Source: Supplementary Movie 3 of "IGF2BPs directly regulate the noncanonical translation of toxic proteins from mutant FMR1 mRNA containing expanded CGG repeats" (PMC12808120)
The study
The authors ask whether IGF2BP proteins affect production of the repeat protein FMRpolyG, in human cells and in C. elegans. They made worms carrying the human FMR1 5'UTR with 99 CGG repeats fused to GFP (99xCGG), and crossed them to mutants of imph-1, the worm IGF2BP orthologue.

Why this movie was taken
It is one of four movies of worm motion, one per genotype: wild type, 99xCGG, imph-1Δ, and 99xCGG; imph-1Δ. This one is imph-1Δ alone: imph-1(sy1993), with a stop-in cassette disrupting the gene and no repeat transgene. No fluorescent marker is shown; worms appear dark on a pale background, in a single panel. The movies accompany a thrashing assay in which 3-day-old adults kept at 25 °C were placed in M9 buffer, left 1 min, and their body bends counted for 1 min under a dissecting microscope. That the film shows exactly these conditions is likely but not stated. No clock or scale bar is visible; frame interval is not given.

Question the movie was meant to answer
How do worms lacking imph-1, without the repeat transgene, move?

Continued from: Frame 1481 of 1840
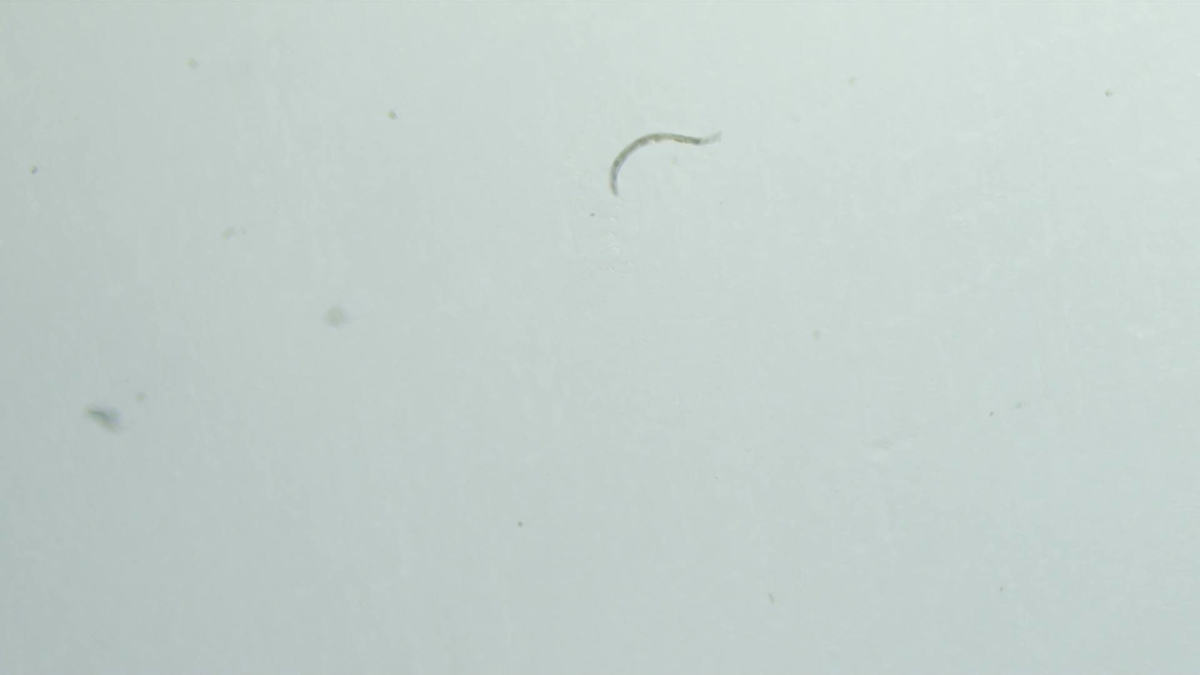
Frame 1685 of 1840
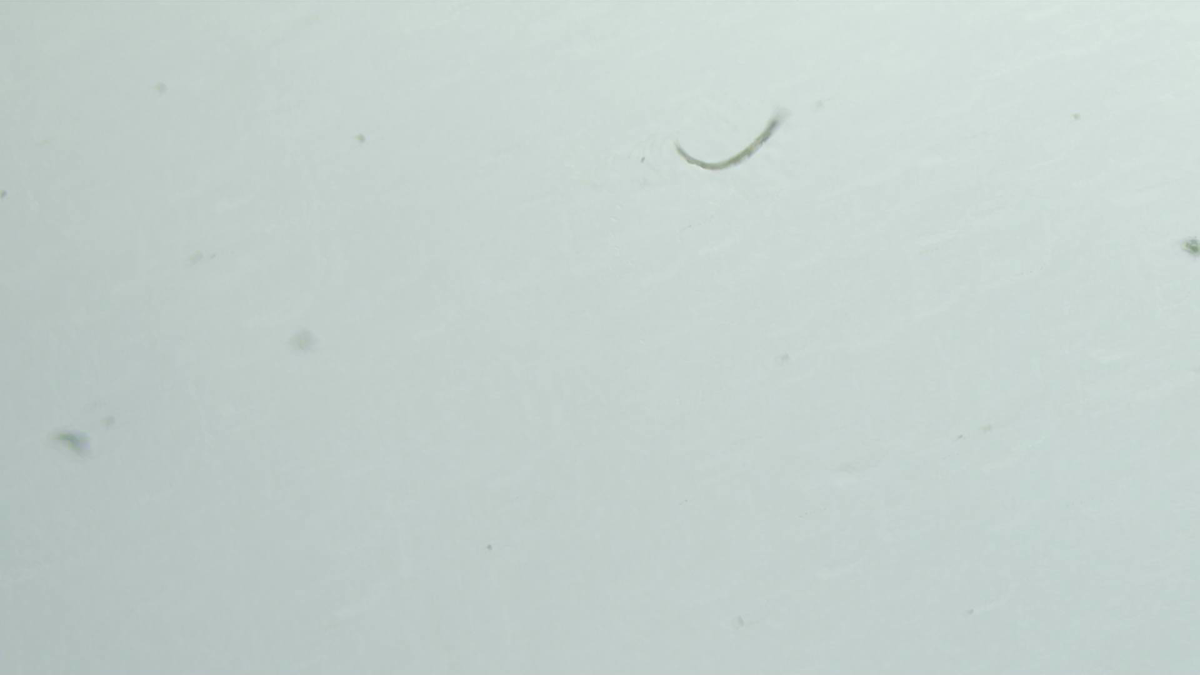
The imph-1Δ worm keeps swimming with the same end leading, but its cycles lengthen gradually and then one stroke is markedly prolonged. Cycles take 23 to 25 frames at first, then 26, 28 and 29, and the last, from about frame 1650, takes about 37. In that stroke both halves stretch: the body holds a deep C toward one side, passes through an S, and then makes an equally deep C toward the other. The mid-body reverses about 15 times in all, so the four final views that share a side are successive strokes and not a held bend.

In the S, the leading half has already curved the new way while the rear keeps the old bend, so each wave still runs rearward. Slowing with deep bends on both sides suggests that the rhythm generator relaxed its pace while the muscle kept its strength. Steering, spontaneous drift in rhythm or early fatigue could each do this.

The worm still covers about 0.8 of a body length against fixed debris, speck following, so thrust is maintained. Nothing here suggests paralysis or coiling, and whether the slower pace lasts cannot yet be told.

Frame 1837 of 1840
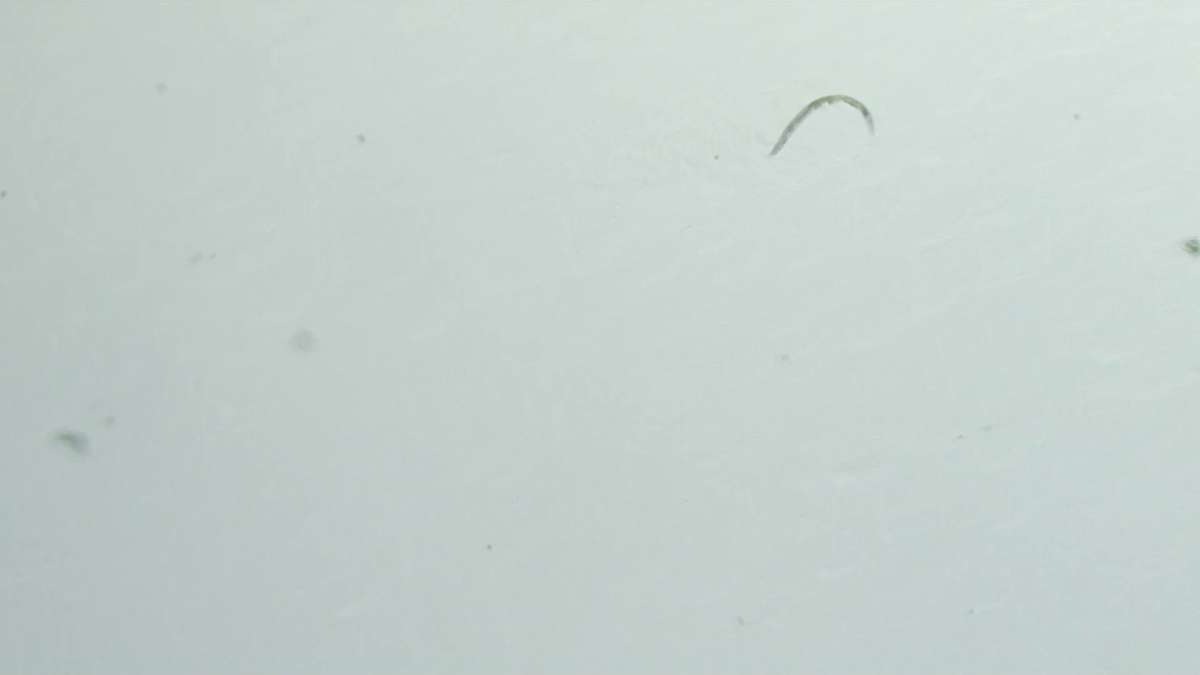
The imph-1Δ worm is still swimming vigorously as the movie ends, and both dorsal and ventral muscles still drive deep bends. The body goes from same-sided Cs, one strongly hooked at the leading half, through S-shapes to opposite Cs. In both S-shapes the leading half has already reversed while the rear keeps the old curve, as in a rearward wave.

The mid-body reverses about 13 times at about 24 frames per cycle (21 to 26), among the fastest strokes of the movie, and each side holds its bend for the same time, about 12 frames. The longer cycles just before therefore did not persist, which argues against fatigue and for a passing change of pace.

The worm gains about 0.6 of a body length on fixed debris, its speck still following. The dark patch behind the pale leading tip still fits anterior gut behind the pharynx, and waves still start there, so forward swimming is well supported.

Overall, losing imph-1 left this worm capable of sustained, coordinated swimming and turning. Its cycles are nevertheless somewhat longer than those of the wild-type worm in the companion movie, about 21 frames if the frame rates match, so mild slowing is possible; one animal each cannot establish it.

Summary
A worm swims by exciting body-wall muscle on one side while relaxing the other. It passes each bend along the body, probably helped by stretch feedback. This unstained imph-1Δ worm bent slowly and lopsidedly at first, 31 to 44 frames per cycle, and curled briefly into a closed ring around frame 149. From frame 233 it thrashed evenly in alternating deep Cs, about 27 frames per cycle. Around frames 601 to 625 it wound into a second ring, toward the same side, paused for about one cycle, then emerged facing roughly back the way it came. Rhythmic swimming resumed at once and continued to the end. Over the whole movie the mid-body reversed about 134 times, or 67 cycles, with a median of 26 frames. Every bend started at the same end, probably the head because a pale tip precedes a dark patch there, and passed rearward. The worm gained ground on fixed debris in every longer interval. Isolated long strokes came near frames 1436 (34 frames) and 1650 (37 frames), but the last strokes took about 24. A second worm kept bending until it left the field just before frame 465.

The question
The movie answers most of it for one animal. A worm lacking imph-1 can thrash continuously, bend deeply to both sides, relay bends rearward, turn sharply and advance. Frames 1–233 show the slow, one-sided start and first ring, 233–465 even thrashing, 465–697 the sharp turn, 1053–1081 bend propagation, and 1249–1837 sustained swimming. I saw no paralysis, lasting one-sided weakness or clear fatigue. Beside the companion movies it swims far better than the 99xCGG worm, which stays in place with one part of the body fixed in a hook and only irregular waves. It is somewhat slower than the wild-type worm, whose median cycle is about 21 frames. The 99xCGG; imph-1Δ worm has a median cycle of about 26 frames, like this one, but with more long strokes. These comparisons assume equal frame rates, supported only by similar movie lengths, and use one worm per genotype. This movie alone cannot show whether losing imph-1 changes FMRpolyG toxicity, since this worm carries no repeats.

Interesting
First, the stroke may be slower than wild type. Median cycles were about 26 frames here and 21 in the wild-type movie. If both play at 30 frames per second, that is roughly 67 cycles per minute here against about 85. I am fairly sure these two animals differ, but confidence that imph-1 is the cause is low; time-stamped tracking of many worms per genotype would test it.

Second, the worm favoured one side early and closed both rings toward it. In the first 233 frames those bends lasted two to three times longer than the opposite ones. This could be steering, settling into liquid, or a dorsal-ventral bias. Wild-type swimmers also curl at times [PMC4102393], and the wild-type worm here made brief, open, curl-like turns. Confidence in the bias is high, in an imph-1 effect low. Marking the ventral side, scoring rings in many worms, and calcium imaging of SMD and RIV would help.

Third, the rhythm changed pace without failing: it quickened near frame 1143, slowed toward 1650, then recovered. Occasional long strokes also appear in the wild-type movie, so this may be ordinary variation in the circuit. Confidence that it varies is high, that imph-1 matters low. Curvature tracking with imph-1 rescue would test this.

